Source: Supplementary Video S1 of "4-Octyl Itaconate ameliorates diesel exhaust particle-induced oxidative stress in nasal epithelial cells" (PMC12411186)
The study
The authors culture human nasal epithelial cells from nasal swabs of young adult volunteers, expose them to diesel exhaust particles, to 4-octyl itaconate (a membrane-permeable itaconate derivative) or to both, and study gene expression, reactive oxygen species and cytokine release.

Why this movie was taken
It is the baseline view of the primary cells in their expansion medium (PneumaCult-Ex Plus) with no particles or other test substance added. Cells in this study were grown in collagen-coated plates at 37 °C. The image is a single grey-scale transmitted-light view that looks like phase contrast; no fluorescent marker or colour is mentioned or visible, so brightness does not report a molecule. A clock at the lower right runs from 0h00m to 24h00m; with 25 frames this suggests about one frame per hour, though the interval is not stated. There is one panel. No scale bar is visible and the magnification is not given, nor is the donor (healthy or allergic).

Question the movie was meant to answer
How do untreated nasal epithelial cells behave in culture over one day, in shape, position, number and coverage of the surface?

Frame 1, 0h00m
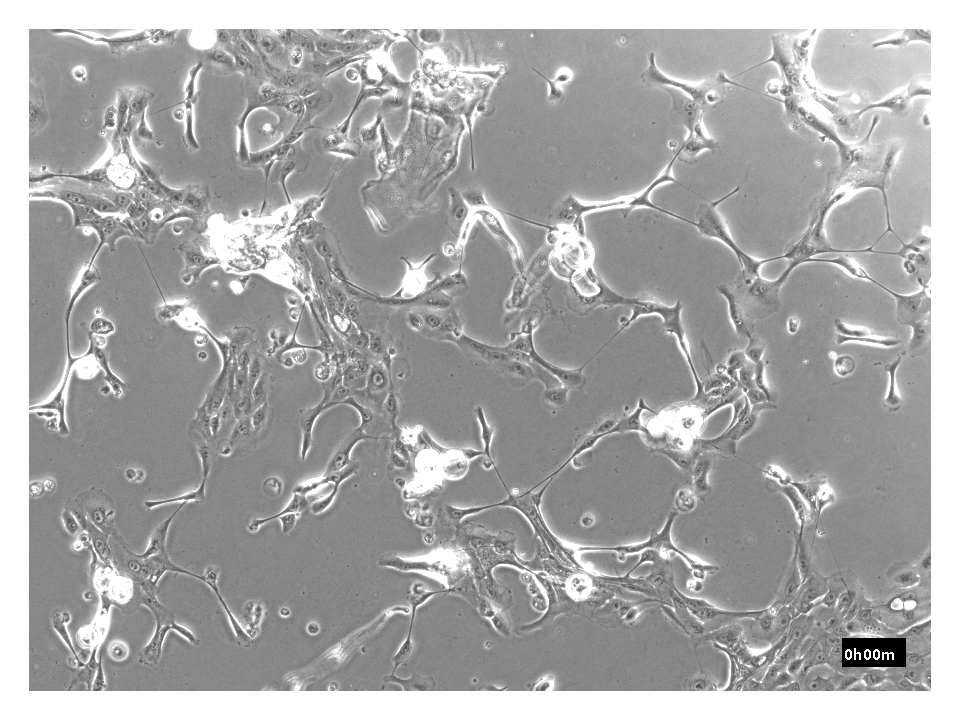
These are primary human nasal epithelial cells. In nose tissue, basal progenitors anchor the epithelium and replace its ciliated and secretory cells. Expansion medium is known to favour these basal-like cells, keeping them dividing rather than differentiating. On collagen they normally grip through integrins, crawl with actin-driven lamellipodia, and join neighbours through cadherin junctions and desmosomes, so that islands spread and merge into a sheet. With no particles or itaconate derivative present, this day-long recording sets the baseline for movement, division, death and coverage.

At the start the culture is well short of confluence. The cells form flat, cohesive islands, with oval nuclei and distinct nucleoli, linked by chains of stretched, spindle-shaped cells around large areas of bare substrate. Hair-thin strands span some gaps; they are probably tethers left as cells pulled apart, or long protrusions, and they suggest tension across the network. Thin, ruffled margins on some islands look like lamellipodia, so those edges may be about to advance. The rounded, refractile cells could be dividing, dying or poorly attached, and the brightest masses are probably piled-up cells and debris carried over from the swab or shed in culture; phase contrast alone cannot separate these. One frame cannot show which cells are moving.

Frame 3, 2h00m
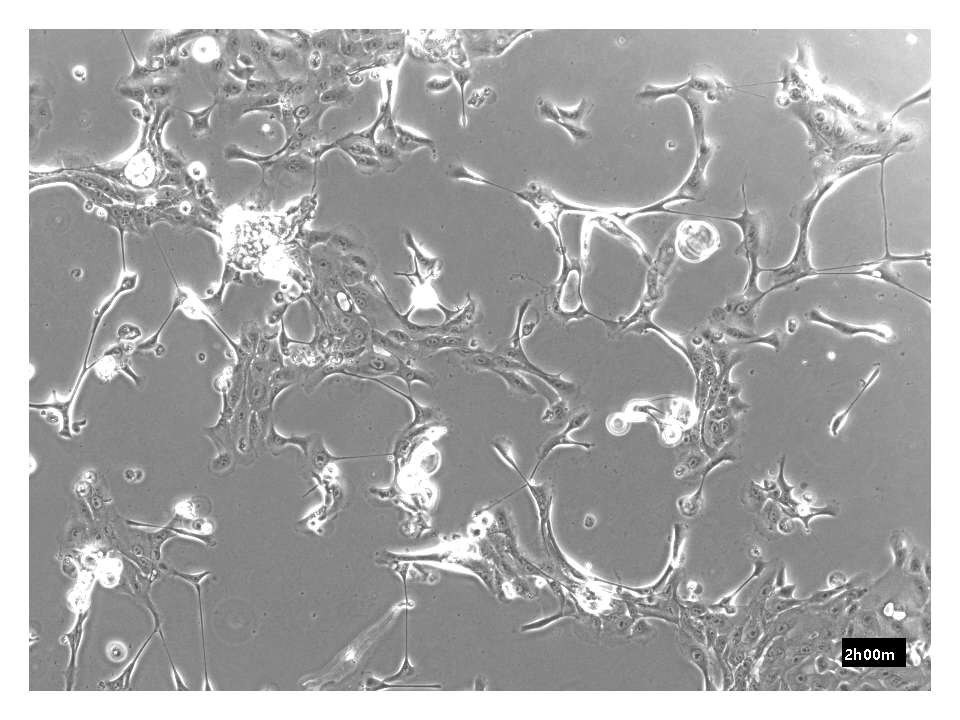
The nasal cells are actively remodelling their network, breaking some connections while packing together elsewhere, with no gain in coverage. The chain that joined the central junction to a refractile mass parts within the first hour, and the cells on its free end stay pulled back. A second chain, above the large lower sheet, gives way in the second hour and leaves a small star-shaped cluster. Actomyosin pull probably exceeds integrin grip or junction strength at such thin points. The granular, folded flap below the upper mass is gone from there by 1h, and a similar flap then lies on the mass's other side; it is probably loose material swung over, rather than a lamella retracting.

Elsewhere, cells converge: the left-central island meets its neighbours, and cells along the right-central strand pack into a compact column. Near the lower edge, cells moving away trail lengthening threads, which supports the tether explanation, although a few older threads barely change. A large refractile mass shifts well away from its original position, as loosely held material would. An isolated cell that was round and refractile at 0h has flattened beside its neighbour by 1h, so rounding here can simply precede spreading. No division is clearly resolved.

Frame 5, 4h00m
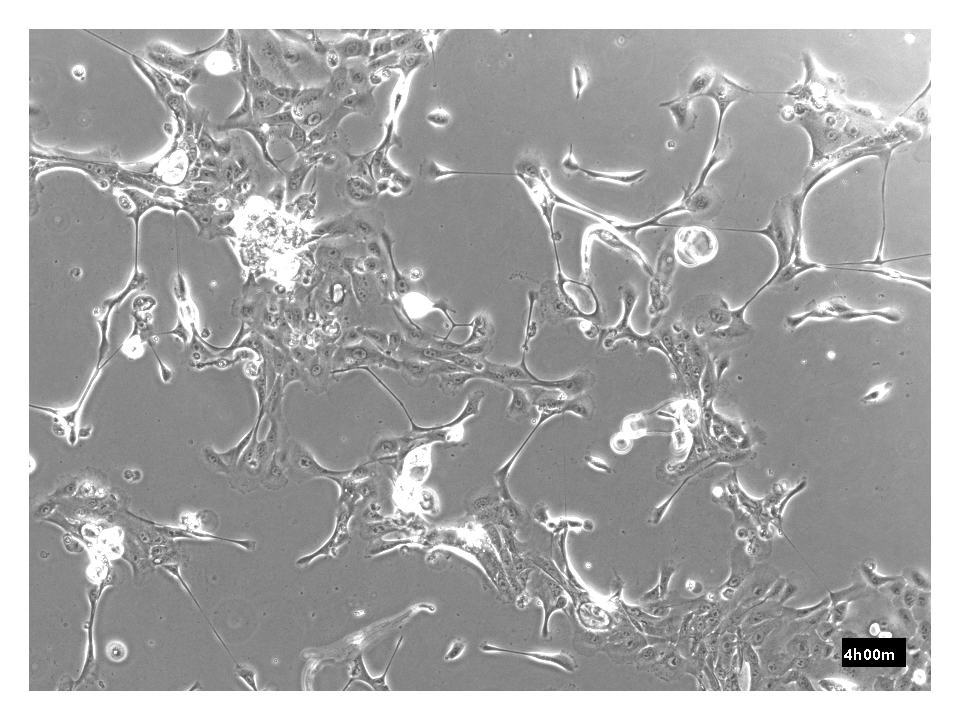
The nasal cells are now sealing gaps within their larger islands, while weak outer links keep failing. Below the central refractile mass, neighbouring cells spread into a small opening, which narrows by 3h and is closed by 4h. Cells of the upper sheet also reach down to the mass. Lamellipodial advance followed by new cadherin contacts probably drives this joining, with actomyosin tension perhaps helping to close the opening. Coverage rises locally, but wide bare areas remain.

At the upper sheet's right edge, a side bridge thins to a thread by 3h and is then lost; the group gathers into a compact clump that still hangs from a taut, refractile strap of cells. Near the lower strand, the right arm of the U-shaped arc is lost by 3h, its cells probably drawn back into the sheet, while the neighbouring island joins the cells to its left.

One isolated spindle cell at the right bends by 3h and has drawn in its long process by 4h, becoming short and elongated. This looks like rear retraction during crawling. The round cell near it at 3h is a separate cell, gone by 4h and probably loosely held, so it is not evidence of mitosis.

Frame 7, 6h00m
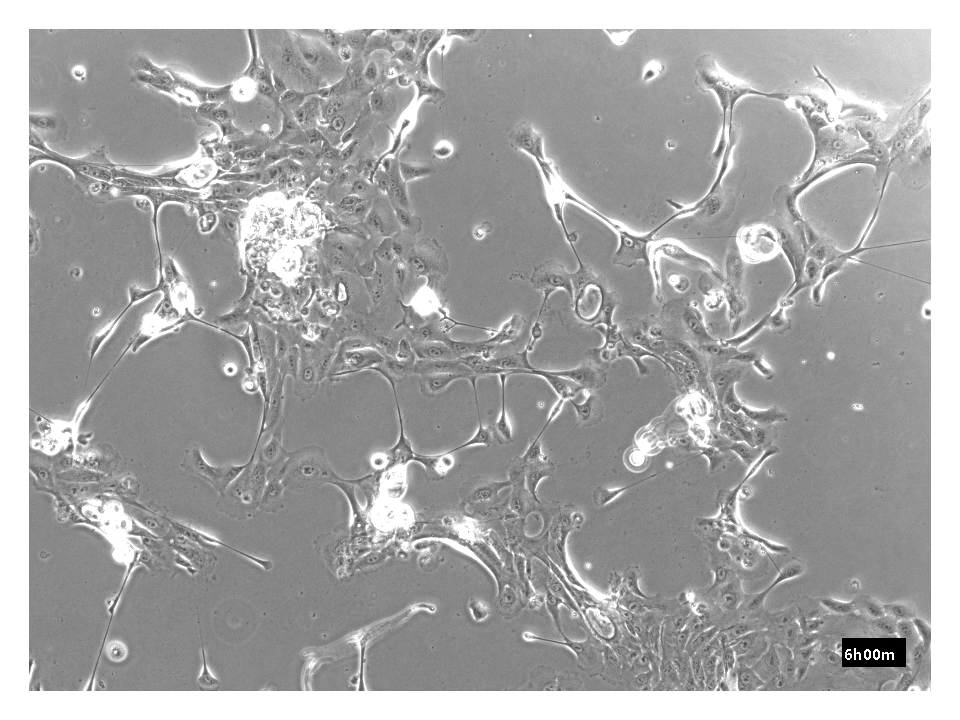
The nasal cells are consolidating into larger sheets by recapturing strays and pockets at their edges, while thin links keep stretching or failing. The upper sheet spreads rightward and absorbs the clump that had lost its side bridge by 4h, so that separation was temporary. A lone spindle cell beside the lower sheet elongates until its tip reaches the sheet by 5h, and its far end has drawn in by 6h. This fits front adhesion followed by actomyosin-driven rear retraction. At lower left, the island meets the neighbouring chain's refractile anchor.

Below the central strand, one cell makes a new contact by 5h, but by 6h its bridge is only a thread. A neighbouring cell crawls away from the strand and trails a second thread, direct support for threads forming as cells separate. The long tether beside the upper sheet is lost between 5h and 6h, and its former end cell now lies against the sheet. Links at the right edge also thin to threads.

No division is clearly resolved, and the covered share of the field has stayed level since the start. The local gains are therefore mainly cells migrating and regrouping, balanced by bare ground opening elsewhere.

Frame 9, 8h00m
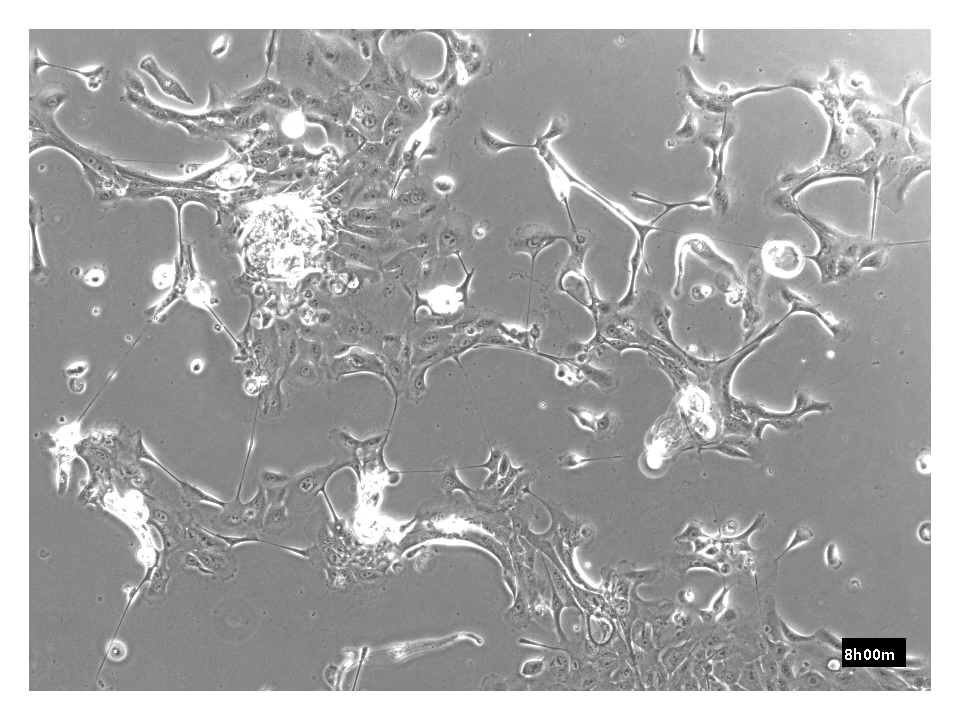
The nasal cells are rerouting their network, with groups giving up one set of neighbours as they reach another. Below the large central mass, the column linking the upper sheet to a small lower group narrows by 7h. By 8h only a beaded thread remains, showing a multicellular bridge becoming a tether. Meanwhile, that group links with the lower-left island through a stretched spindle cell, and a second elongated cell reaches toward the lower central island, building a lower band. Cells below the central strand similarly settle against the lower sheet, still trailing a faint thread.

At the upper right, the junction of the chains loses contact with a bent, refractile arch by 7h, and a cell there extends down to the central-right strand by 8h, while the junction's long thread persists. Release from one contact may let such cells re-form protrusions elsewhere. The right-hand bridge and the strand above the lower-right sheet fail, leaving a compact island there.

Beside the large mass, cells become stretched radially, suggesting pull toward it. Large gaps persist, and no division is clearly resolved.

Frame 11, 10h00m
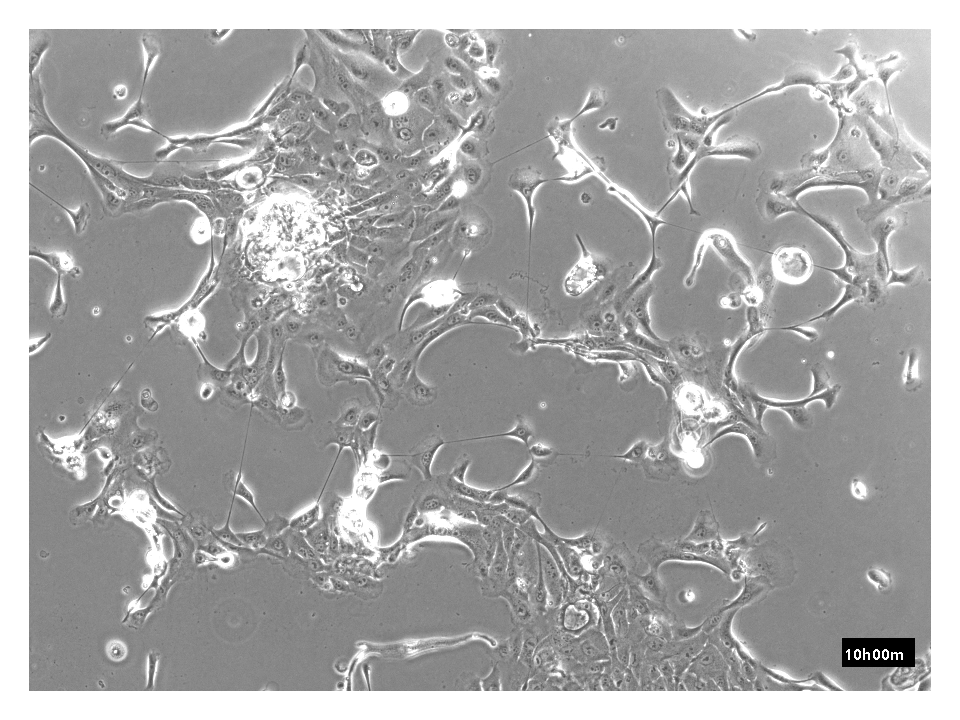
The nasal cells are now shifting from rearranging links to filling in the sheets, probably because junction-linked neighbours share traction and hold ground better than stretched chains. Beside the large central mass, the upper sheet closes its small internal openings by 9h, and the left-hand column is drawn in until the slit beside the mass is nearly sealed. Along the lower band, spindle links thicken into a continuous multicellular bridge. The lower-right island, which had separated by 8h, rejoins the main lower sheet through arcs that enclose a bare gap.

Weak sites still fail. The looped link above the central strand collapses by 9h into a refractile, granular clump, isolated by 10h with a short tail; this suggests lost adhesion, though death cannot be confirmed. Nearby, an arm cell reaches the upper sheet, trailing a thread back to its old strand. The lower-left tail also withdraws.

No division is clearly resolved, so migration and spreading still best explain the local gains; wide gaps remain.

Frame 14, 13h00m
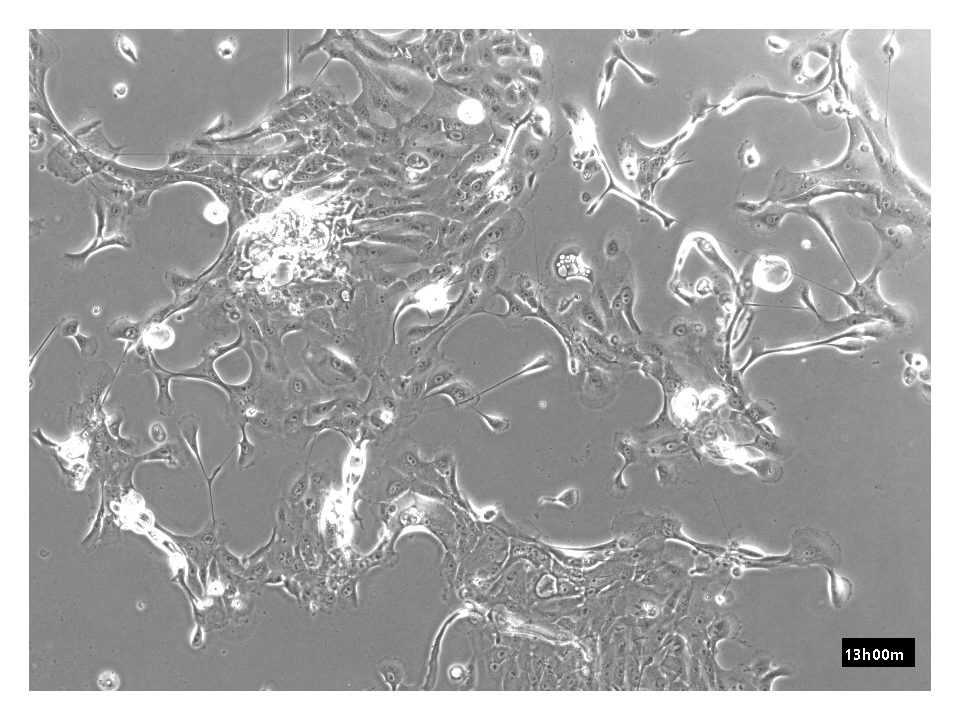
The nasal cells are now joining sheets through spreading fronts, while sparse links still fail; the covered share of the field, level until about 7h, is now clearly rising. Below the large central mass, the upper sheet fills openings and advances down to the lower column, making a broad, continuous contact. The central strand also relaxes into flattened cells with ruffled, lamellipodium-like fringes. The link above it thins by 12h and breaks by 13h, and the freed cells spread nearby; released tension probably favours this. At the bottom, a hooked ribbon swings onto the lower sheet. It has kept its form since 0h while cells reshape hourly, so it is probably inert folded material pulled by attached cells. The sheet's lower-right arc withdraws.

A division is now well supported. At 10h a single tethered spindle cell lies in the bare area; at 11h the same spot holds a refractile doublet with two equal halves; by 12h two flattened cells, each with a nucleus, lie there joined by a narrow bridge, with a third cell arriving beside them. Hourly sampling leaves some doubt.

The granular clump I read as losing adhesion stays in place and now looks like a vacuolated cell with a thin, attached margin, so that reading weakens. Its vacuoles may indicate stress, but death is not shown.

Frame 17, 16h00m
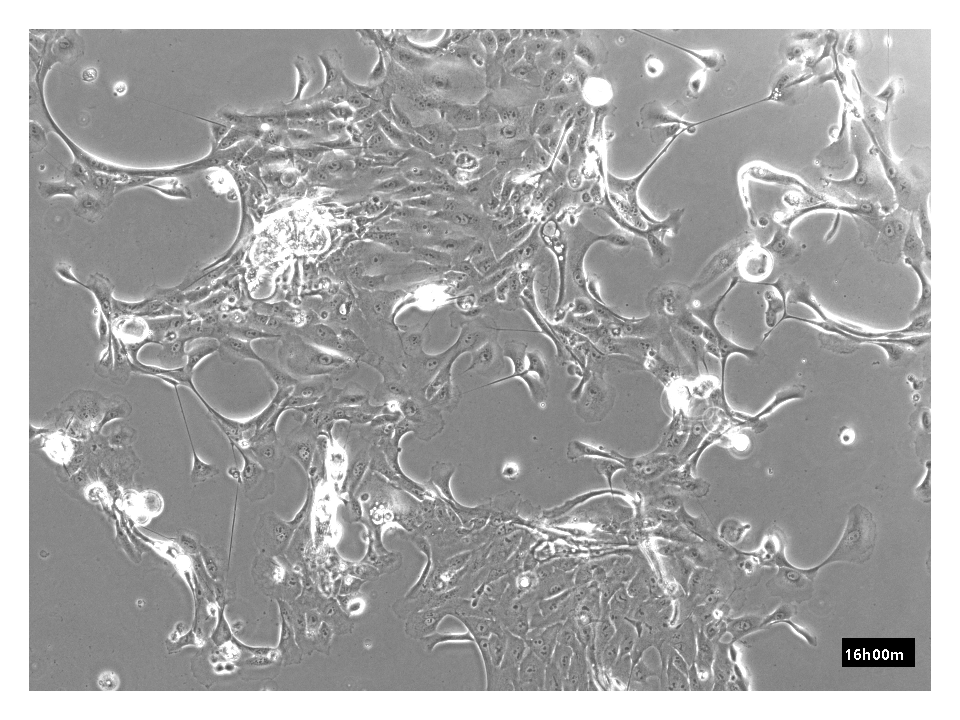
The nasal cells are joining formerly separate groups through advancing sheet edges, and new contacts redirect tension in the sparse network. The upper sheet spreads rightward until it meets the refractile column beside it, largely closing the corridor between them by 16h. The lower sheet also fills the bare corner along its left edge, taking in its arc. Lamellipodial advance with junctions forming behind probably drives both.

On the right, cells of the outer group reach the large rounded body by 15h. By 16h the bent, refractile arch has left the central-right strand and lies against that group. It has kept its bent form while cells around it changed, so it is probably stiff material pulled across once its old attachment gave way. The upper-right chain thins to a thread, and the lower-left island separates from the group above and fans out broad lamellae.

The vacuolated cell elongates and now bridges the upper sheet and central strand, so it is motile, and my suggestion of stress weakens. At the lower end of the lower-left island, a lone cell at 15h gives way at the same spot to a refractile pair of equal bodies at 16h, a strong candidate for late mitosis. One strand cell is rounded at 15h but not at 16h, another possible mitosis without resolved daughters.

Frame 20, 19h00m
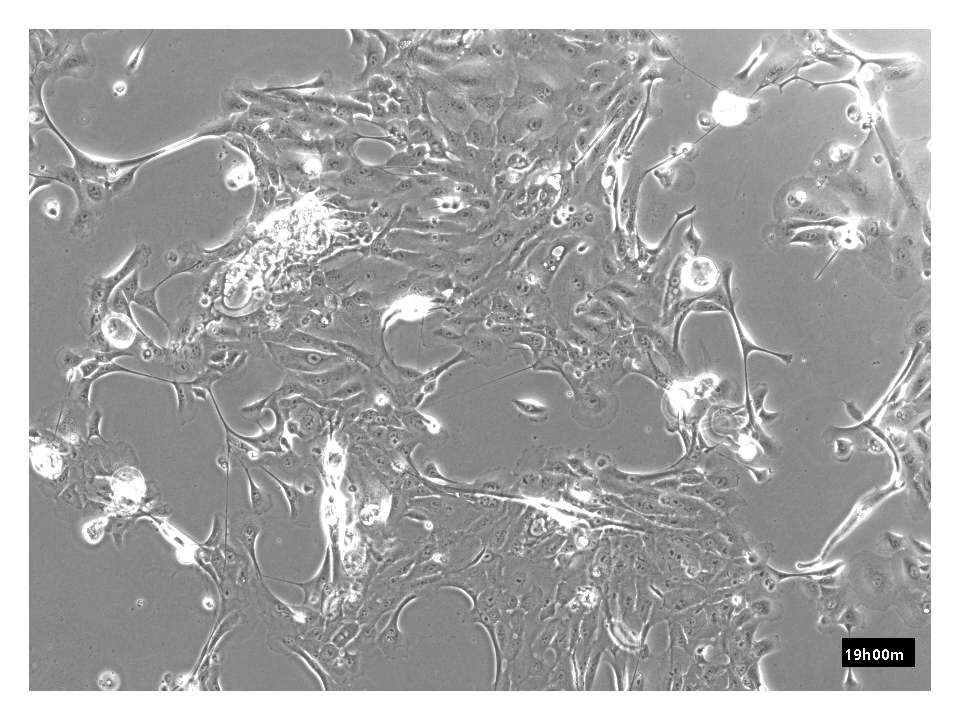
The nasal cells are fusing their central groups into one sheet, while the outer right group is cut loose. The upper sheet and central strand spread from both sides into the bay between them, which is closed by 19h; the vacuolated cell now lies embedded among them. At the bottom, cells fill the corridor between the lower column and lower sheet. The chain from column to lower-left island breaks by 18h, but margins from both sides nearly meet again by 19h. The lower sheet also fills the gap under its upper arch. Spreading followed by new junctions still explains this best.

The outer group's contact with the large rounded body, made by 15h, is a thread at 17h and gone by 18h, when the body has shifted toward the central sheets. Its downward link thins and breaks by 19h, and the refractile arch beside it refolds at 18h, leaving a compact knot at 19h. Contraction probably exceeded grip there, yet nearby cells remain broadly flattened. The hooked ribbon has crossed the lower sheet and by 19h lies against the right-edge island, a sign that cells can haul stiff material far.

Division is resolved within the lower sheet: where one flattened cell lay at 17h, two rounded cells share a straight border at 18h and have flattened side by side by 19h. The pair at the lower-left island is also followed by two spread cells at 17h. A refractile doublet within the upper sheet at 19h remains unproven.

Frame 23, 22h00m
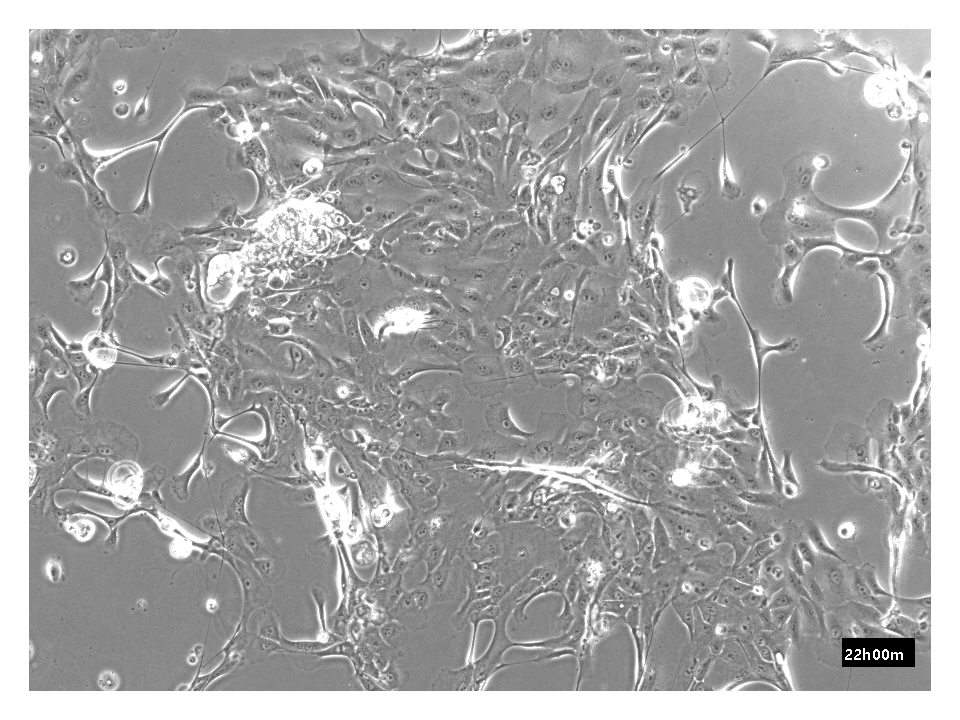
The nasal cells are closing the central bay from several sides, making a broader continuous sheet while the margins still break and re-form. By 20h its lone spindle cell lies near the lower sheet; from 21h flattened cells advance inward, and by 22h thin, lamella-like margins cover most of the bay. The lower sheet also packs in under the refractile cluster and spreads toward the lower-right cells. Spreading with lateral junctions forming behind remains the likely mechanism.

The bottom gap, almost closed at 19h, reopens by 20h, and cells later reach back across it to make a bridge by 22h. Along the lower sheet, cells enter the arch, but elongated holes open between them, probably because migration and tension outpace spreading there.

The compact knot beside the outer right group is gone by 20h, and cells there send out long arms, so the cells themselves recovered or were never lost. The upper-right refractile mass moves outward within an hour along its long tether. The 19h doublet is no longer refractile by 20h, compatible with mitosis but still unproven.

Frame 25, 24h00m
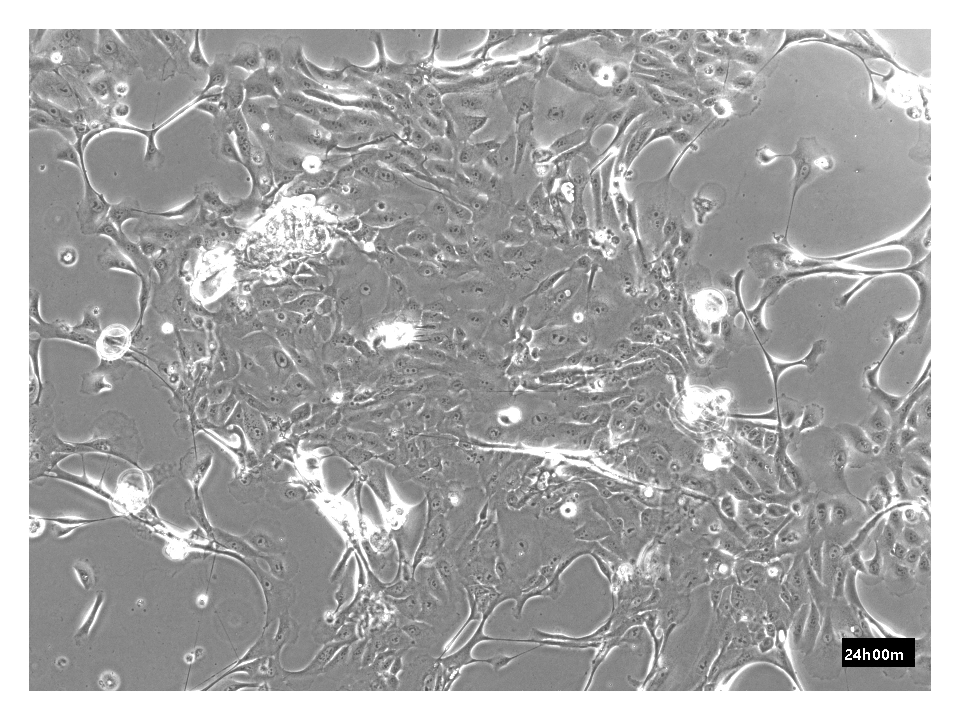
The nasal cells are extending the central sheet outward, joining the right-edge island while sparse links keep changing. By 23h that island's stretched arm swings down to the lower sheet and a broad lamella spreads above it; by 24h flattened cells close much of their corridor. The outer right group narrows into bands and touches the neighbouring Y-shaped strand, leaving one cell on a thread.

The central bay is now covered. Its lone spindle cell probably rounds by 24h, which could be mitosis or loosened adhesion. At lower left, one isolated cell at 22h is followed by two nearby at 23h, both elongated by 24h: a good division candidate, though a second cell may have drifted in.

Under the lower arch, holes merge and widen, so tension still outpaces spreading locally. Over the day, untreated cells remain motile and mostly attached. The covered area has grown by about half, nearly all of it after the first 7–8h, through migration, spreading and some division, without reaching confluence. The division rate remains unmeasured.

